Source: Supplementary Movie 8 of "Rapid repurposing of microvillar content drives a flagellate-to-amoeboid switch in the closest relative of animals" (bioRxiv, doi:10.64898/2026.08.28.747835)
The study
S. rosetta is a single-celled relative of animals that normally swims with a flagellum surrounded by a collar of microvilli. The authors squeeze living cells into a very thin space, film them, and test whether calcium signalling plays a part in how they respond.

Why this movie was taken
It is the control for a drug experiment with ruthenium red, a broad calcium channel inhibitor. These wild-type cells were under confinement without the drug; the methods say controls received the vehicle (water). The general confinement method uses a coverslip with 2 µm micropillars lowered by suction. The caption does not say when confinement began relative to the first frame. There is one grey transmitted-light panel (the methods describe DIC), with no fluorescent marker visible. The printed clock runs from 0 to 100 sec over 101 frames, about 1 s apart. Scale bar 20 µm.

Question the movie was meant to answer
How do the shape and outline of confined cells behave over time without the drug, as a reference for treated cells?

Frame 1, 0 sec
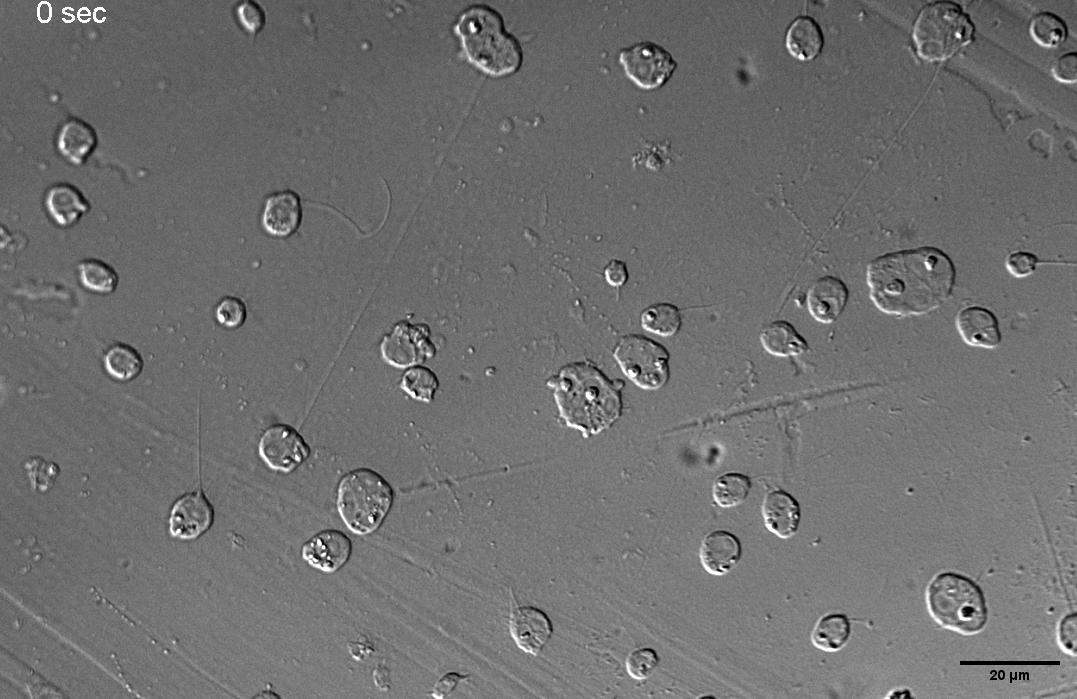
Each cell here is a single *S. rosetta*. Normally an apical flagellum drives swimming and draws bacteria onto the surrounding collar of actin-filled microvilli (PMC4012994). In a companion movie of actin-labelled cells, F-actin sits mainly in the collar before confinement, and the authors report no detectable cortex until confinement makes one form within seconds. Tight confinement can switch these cells into an amoeboid state: a contractile cortex probably raises pressure, membrane lifts off it as blebs, and actin then rebuilds beneath the membrane and retracts it, while the flagellum is often withdrawn. Calcium entering through channels could help trigger this switch, and these untreated cells show the response with any such entry left intact.

The population is already mixed at clock 0. Many cells are rounded and smooth, but a few, including a large central cell and one with a cluster of lobes along one side, have knobbly margins that suggest blebbing. One still frame cannot show whether those lobes are growing or retracting. Some cells keep a flagellum, including a straight one about 20 µm long on a lower-left cell and a long curved one on another. Faint lines splayed around a few flagellar bases are probably remaining collar microvilli. Bodies range from about 5 to 18 µm long, and the broadest are probably strongly flattened, though fused or multiple cells are possible. Because confinement's start is unknown, this may not be the resting state.

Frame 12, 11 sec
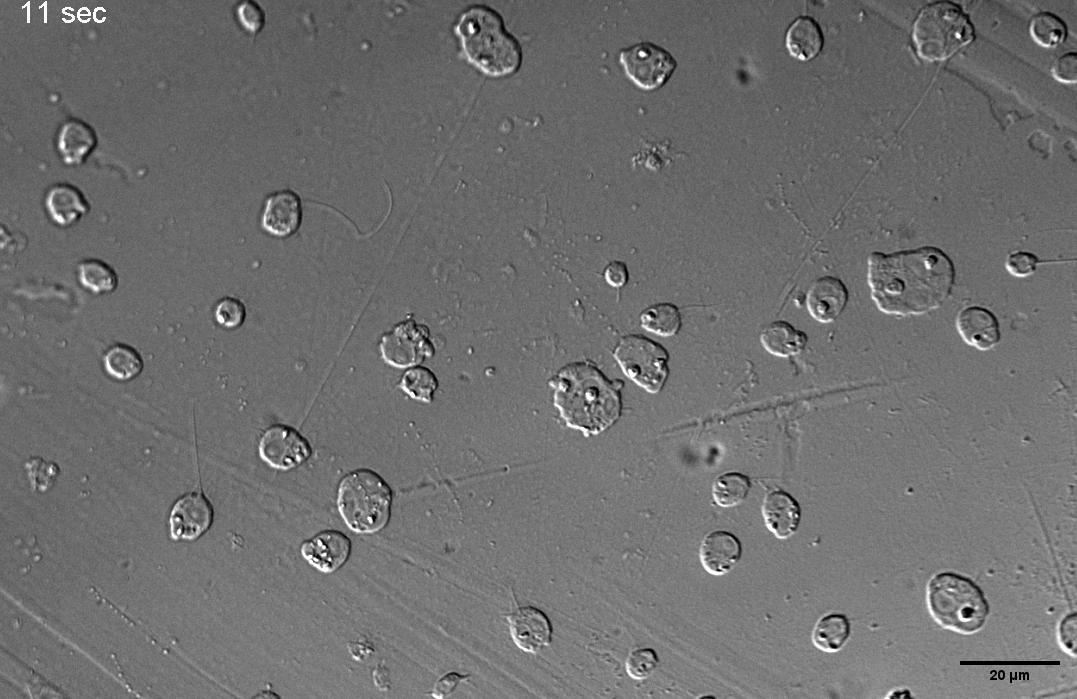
Several cells are actively remodelling their edges, so shape change is under way without the drug, though only in a subset of cells. The broad, flattened cell pushes one margin out into a squared corner, and the cell beside the knobbly central one changes from a rounded end to a tapered one. Others rearrange or lose small lobes: one cell near the top becomes smoother, while another's pointed end becomes lobed. Local outgrowth within seconds fits pressure-driven blebbing, with smoothing as the cortex pulls membrane back, but actin and calcium are not visible here.

The central cell's knobs barely change over these 11 seconds, so its edge is slower than those of its active neighbours for now. No cell clearly travels, so these protrusions are not producing net migration.

At least one cell, near the lower right, still sweeps its flagellum through different positions, whereas the long curved flagellum on another stays nearly still, perhaps pinned. The lower-left cell's straight flagellum leans slightly and its visible length falls from about 20 to 17 µm, a loss that tilting out of focus could still explain. Flagellar motility therefore persists in some cells while others deform.

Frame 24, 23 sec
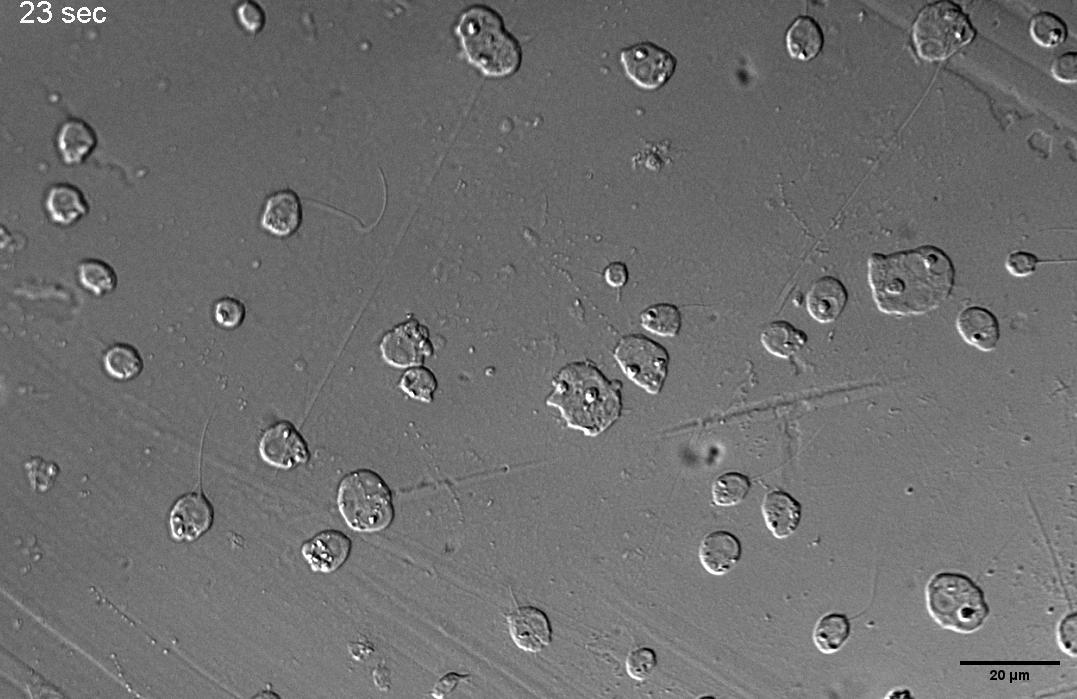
The large central cell is now remodelling its edge. Over about 10 seconds, one side changes from small rounded bumps to a few pointed projections with concave margin between them, and the main point advances by only 1 to 2 µm. Simple blebs would be rounded, so the cortex is probably pulling membrane inward between places where the edge is held by adhesion or drag. Uneven retraction after blebbing could look similar.

The cell at the base of the long straight track also becomes more angular, while the broad flattened cell keeps its squared corner. Most other cells hold their outlines, and none clearly travels, so cortical activity is local and unsynchronised.

Flagella still move: one small lower-right cell's flagellum is now visible, and the long curved one shifts slightly distally, so it is not wholly immobilised. The lower-left cell's flagellum swings across to lean the other way around 18 to 21 sec and bends near its tip, so it can still move. Its visible length is about 16 µm, shorter again than at 11 sec, which begins to suggest slow shortening, although part of the tip could be out of focus.

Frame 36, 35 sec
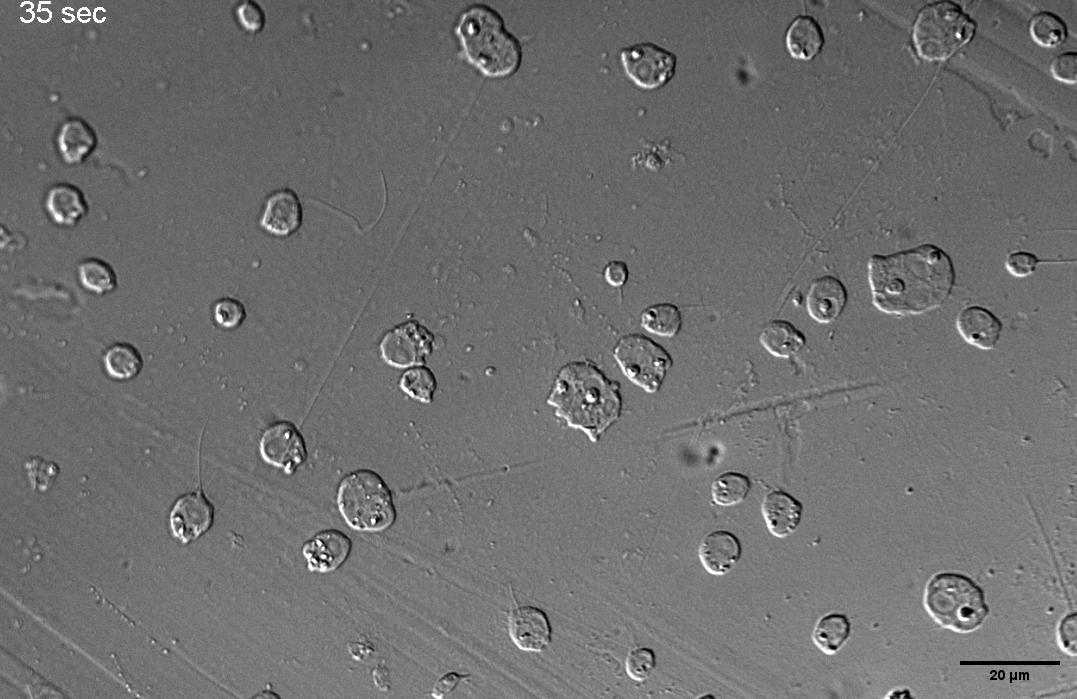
The central cell is shifting its protrusive activity around its margin. The left-hand points flatten into a scalloped edge, while a narrow projection emerges at the lower end around 29 sec and is still there at 35 sec, about 1 to 2 µm long. This turnover means the points noted earlier are not fixed anchors. Probably the cortex weakens or detaches at one site, where pressure pushes membrane out, while actomyosin pulls other sites back. Membrane held by adhesion during retraction could also leave such a point.

Its neighbour reverses its earlier taper, becoming blunter and lobed at that end. The angular cell at the base of the long track rounds up but keeps a small lobe, and several small cells become smoother. Shape change is therefore reversible within about 10 seconds, still without clear migration.

The lower-left cell's flagellum keeps the same gentle curve but its tip has moved closer to the body, leaving about 15 µm visible, so shortening is now a steady trend. Below the centre, one cell's flagellum swings through different angles and is hard to see by 35 sec. The lower-right cell's flagellum is also lost from view. Fast beating or defocus could explain both of these, so they are not evidence of retraction.

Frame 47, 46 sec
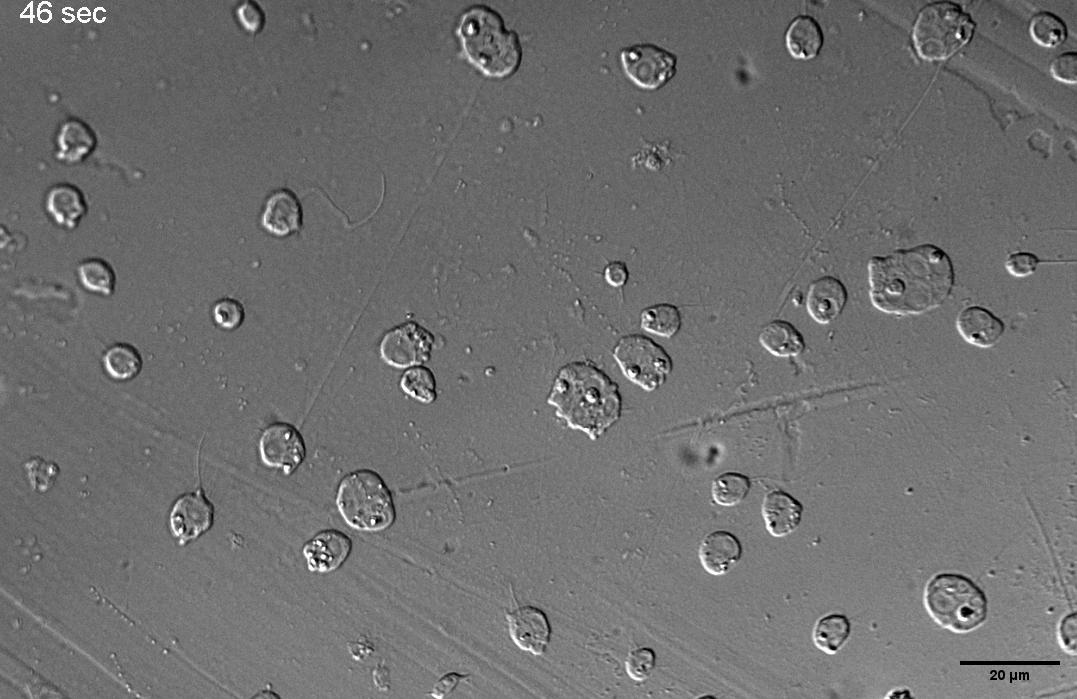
The lower-left cell is probably starting to withdraw its flagellum. Its visible length drops from about 15 to 11 µm within this interval, and from about 40 sec a small bright swelling appears where the flagellum meets the body. The shaft stays sharp while the tip approaches, and the body remains in focus, so loss of focus alone fits poorly. Membrane or axoneme gathering at the base would explain the swelling, but neither is labelled.

The central cell meanwhile pulls back its newest protrusion. The narrow lower projection shortens into a few small bumps by 46 sec, having lasted about 10 to 15 seconds, which fits cortex rebuilding beneath protruded membrane and contracting. Its neighbour becomes more evenly oval, with small bumps remaining. The two-lobed cell near the top deepens the notch between its lobes, with a shoulder starting to swell beside it; nothing shows that this is division. The large lower-right cell smooths its margin, and a small cell near the bottom gains a bump. Protrusion and retraction continue out of step between cells, without clear migration.

The flagellum below the centre reappears extended near 39 sec, so its earlier disappearance was motion or defocus, not retraction. The long curved flagellum forms a new bend near its body from about 42 sec while its older sharp bend opens, so it too can still move.

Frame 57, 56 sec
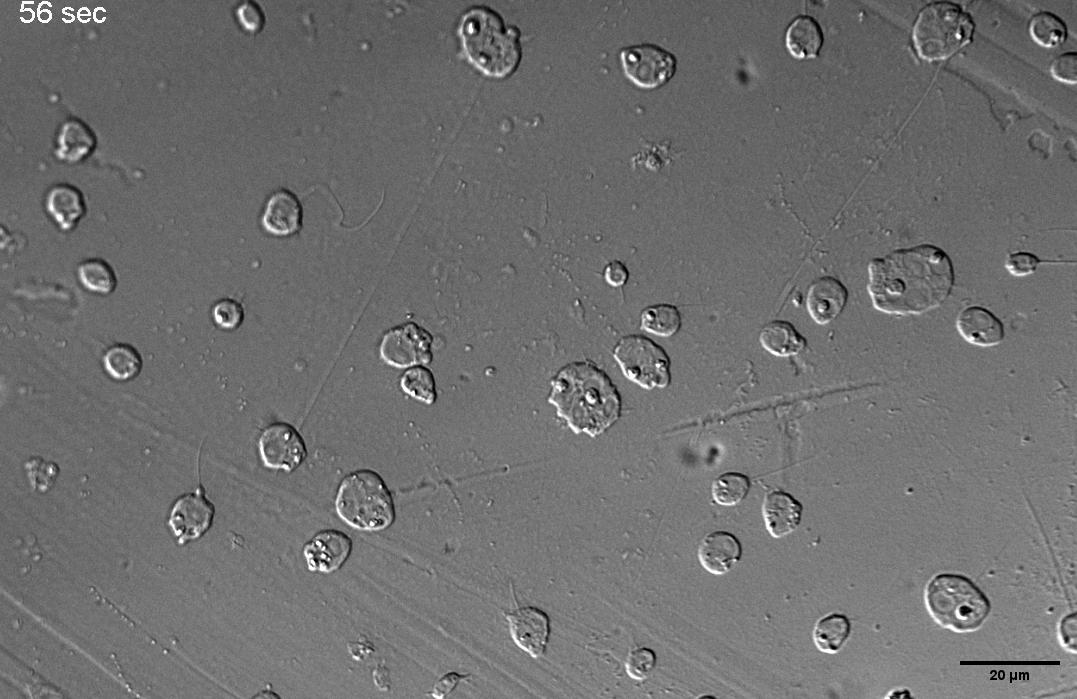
The two-lobed cell near the top now carries a small rounded lobe beside its notch. This favours local bleb-like swelling over constriction of the whole cell, although cortical pulling at the notch could contribute. The central cell finishes absorbing its narrow lower projection and also the round knob on its opposite shoulder, which had lasted since the start, leaving a shallowly scalloped margin. Its neighbour's lower end becomes blunter and more squared again. The cell at the base of the long track loses its small lobe, while a flagellated cell near the bottom changes from a notched to a tapered end.

The broad flattened cell keeps its corner, and many small cells barely change. Cortical remodelling therefore remains local, reversible and uneven between cells, without clear migration; calcium's role cannot be judged from this control alone.

Flagella behave differently between cells. The lower-left cell's is down to about 10 µm of visible shaft, and the swelling at its base has grown into a distinct knob, strengthening the case that it is being drawn in. The flagellum below the centre instead swings out at several angles, and the small lower-right cell's fades in and out of view, consistent with continued movement or changing focus.

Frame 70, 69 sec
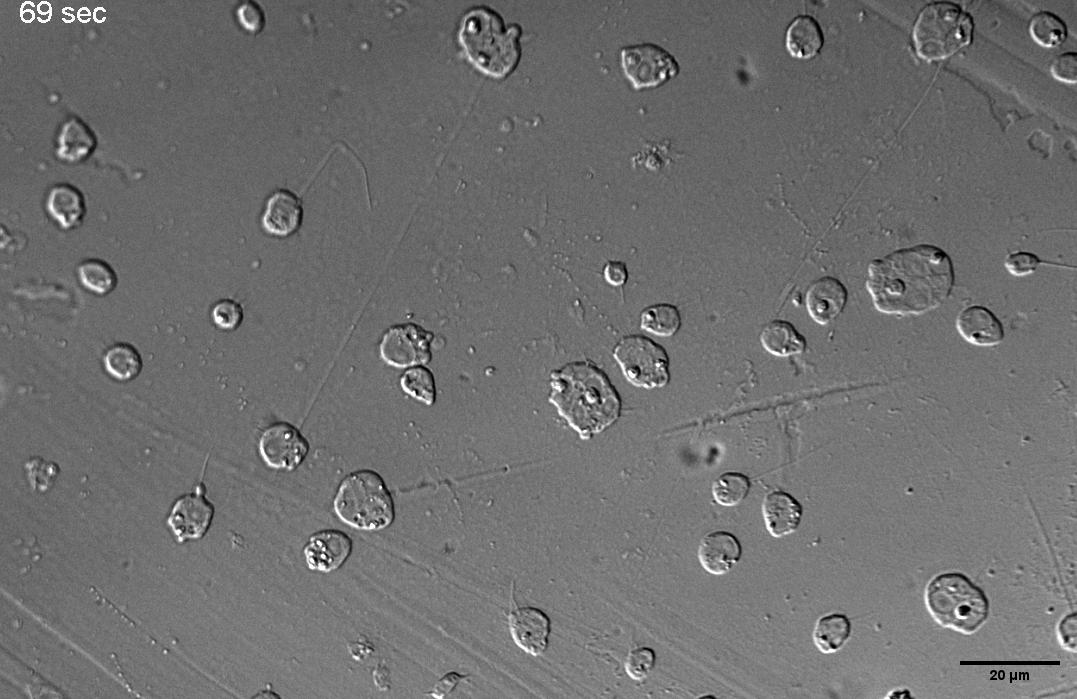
The central cell renews protrusion at its lower end, about 2 µm to one side of the projection it absorbed earlier. A short, blunt knob appears there by about 62 to 66 sec and remains at 69 sec, while parts of the scalloped left edge smooth out. Repeated outgrowth along this stretch suggests locally weak cortex or weak membrane attachment, so pressure may keep pushing membrane out there; an adhesion point is an alternative.

The oval cell right of the two-lobed one becomes angular, with new pointed corners. Others go the opposite way: the granular cell beside the large oval cell at lower left loses some of its knobbly outline, and the flagellated cell near the bottom rounds its tapered end. The two-lobed cell keeps its side lobe, so that protrusion outlasts the central cell's earlier one.

The lower-left cell's flagellum shortens further, to about 9 µm beyond a now prominent basal knob. By contrast, the long curved flagellum keeps its length while it unbends its hook and swings into a single arch, mostly after 62 sec. Shortening is therefore not shared by all cells. The arching movement takes seconds, much slower than normal swimming beats, probably because nearby surfaces drag on it. No cell clearly migrates.

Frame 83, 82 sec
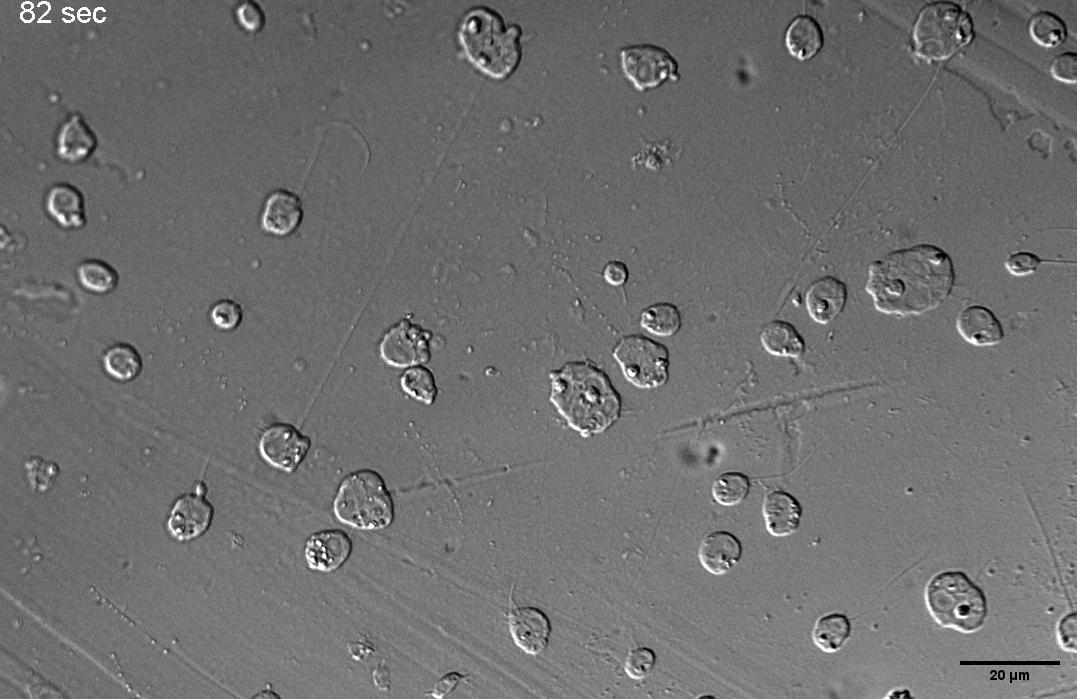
Cortical smoothing now dominates in several cells while others form new lobes, so the remodelling continues without synchrony. The flagellated cell at lower left loses its basal points one after another and is nearly oval by 82 sec. At the opposite pole its flagellum keeps shortening, to about 7 µm beyond the enlarged knob at its base, so this cell restores a compact body while it probably withdraws its flagellum. The two processes can run side by side at opposite ends of one cell. The granular cell nearby also rounds up, and the central cell's blunt lower knob flattens partly but is not fully absorbed.

In the opposite direction, the cell at the base of the long track extends a pointed side lobe with a notch beside it, and the angular cell near the top gains a small knob. Pressure probably pushes out weak cortex there, though actin remains unseen.

The long arched flagellum curls back into a rounded hook, mainly by about 73 sec, so its bending is reversible and it shows no comparable shortening. The small lower-right cell's flagellum is again extended. No cell clearly migrates.

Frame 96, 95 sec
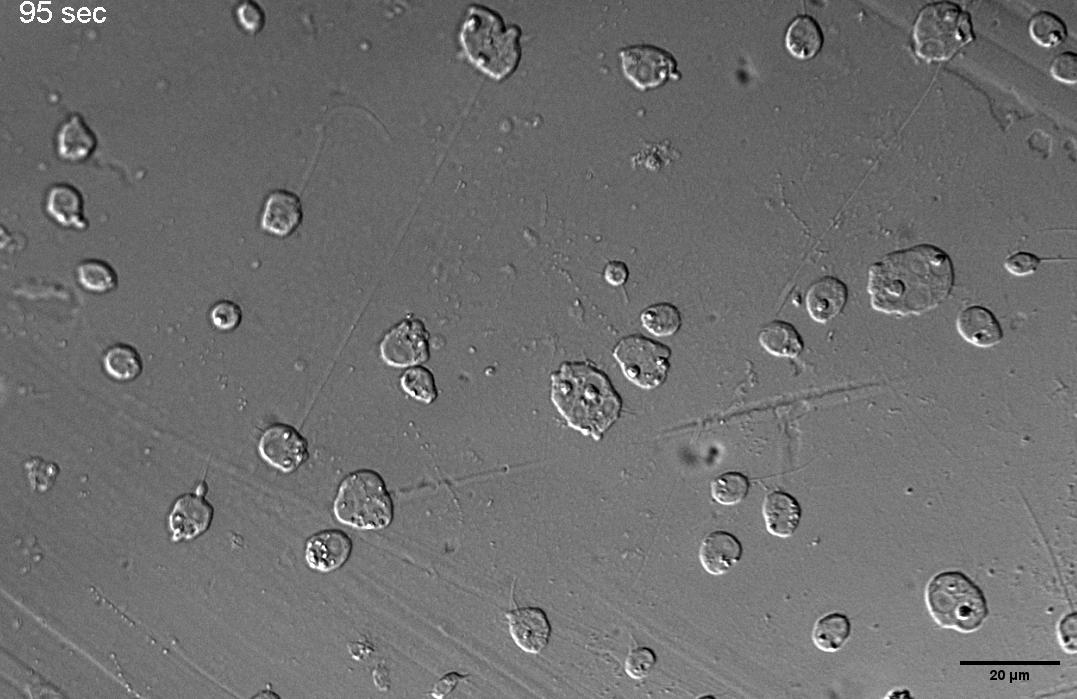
Cells are renewing protrusion where their edges had grown quieter, so smoothing was not a lasting return to rest. The central cell pushes out its lower end for a third time, 2 to 3 µm beside the flattened earlier knob: a low bump there becomes a short knob by about 91 sec and projects further by 95 sec. Recurrence at neighbouring points strengthens the case for a stretch of weak cortex or membrane attachment rather than one fixed gap, although adhesion remains possible. The lower-left cell regrows a small basal lobe after becoming nearly oval, while its flagellum shrinks to a 5 to 6 µm stub beyond the basal knob.

In contrast, the cell at the base of the long track absorbs its pointed lobe, leaving only low bumps, as expected if the cortex reforms and contracts beneath the protruded membrane. Other protrusions last: the two-lobed cell keeps its side lobe, the angular cell near the top keeps a small necked knob, and a small cell near the left edge lengthens a narrow lobe. Protrusions therefore differ in lifetime between cells.

The long flagellum opens its hook into a wider arch again, so its slow bending continues. No cell clearly migrates: without the drug, protrusion still reshapes bodies locally rather than carrying cells forward.

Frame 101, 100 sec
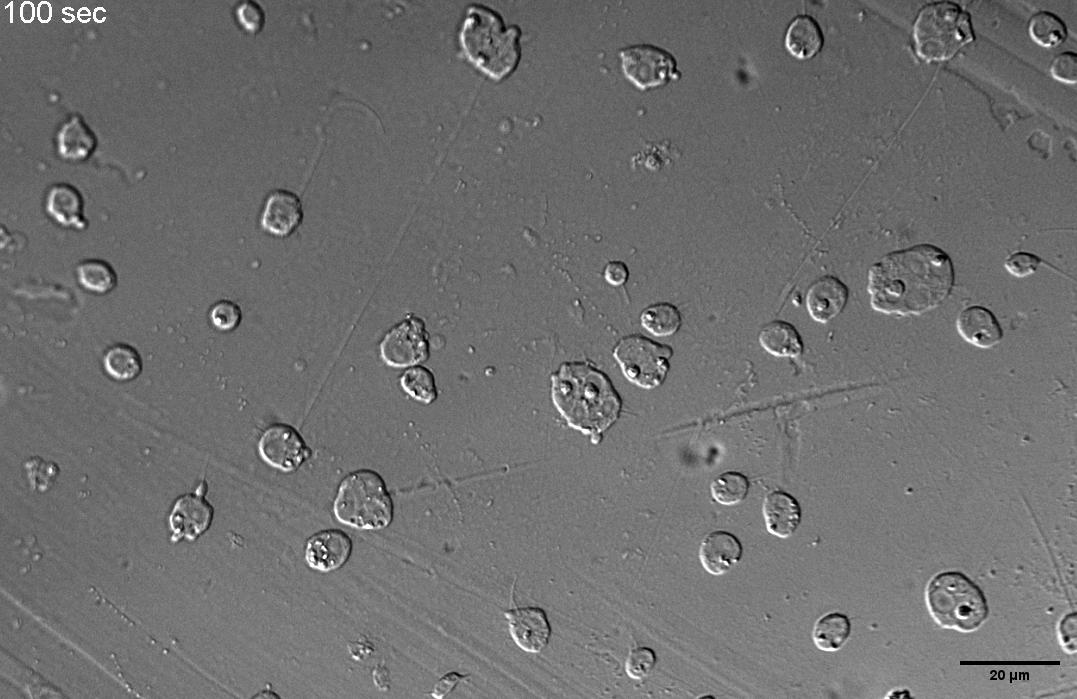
The cells end the movie still protruding, with new lobes appearing within about five seconds. The central cell's lower point becomes a rounded knob on a narrower neck. That shape fits pressure pushing membrane through a local gap in the cortex better than a fixed adhesion pulling out a point, though actin is unseen. Its neighbour's rounded lobe at the upper corner bulges further, the lower-left cell now has two basal lobes instead of one, and the cell at the base of the long track pushes one of its low bumps out into a small side knob.

Flagella differ in fate. The right-hand small cell's swings to a new angle by 100 sec, and the long flagellum's arch tightens slightly, so both persist. The lower-left cell is left with about 5 µm of visible flagellum beyond a large basal knob, a quarter of its starting length, so it has probably withdrawn most of the shaft. Many compact cells barely change, and none clearly migrates.

Without the drug, then, the reference behaviour is repeated, local and often reversible edge remodelling in a subset of cells, with most visible flagella kept and at least one apparently being withdrawn. Whether calcium entry sustains it requires comparison with treated cells.

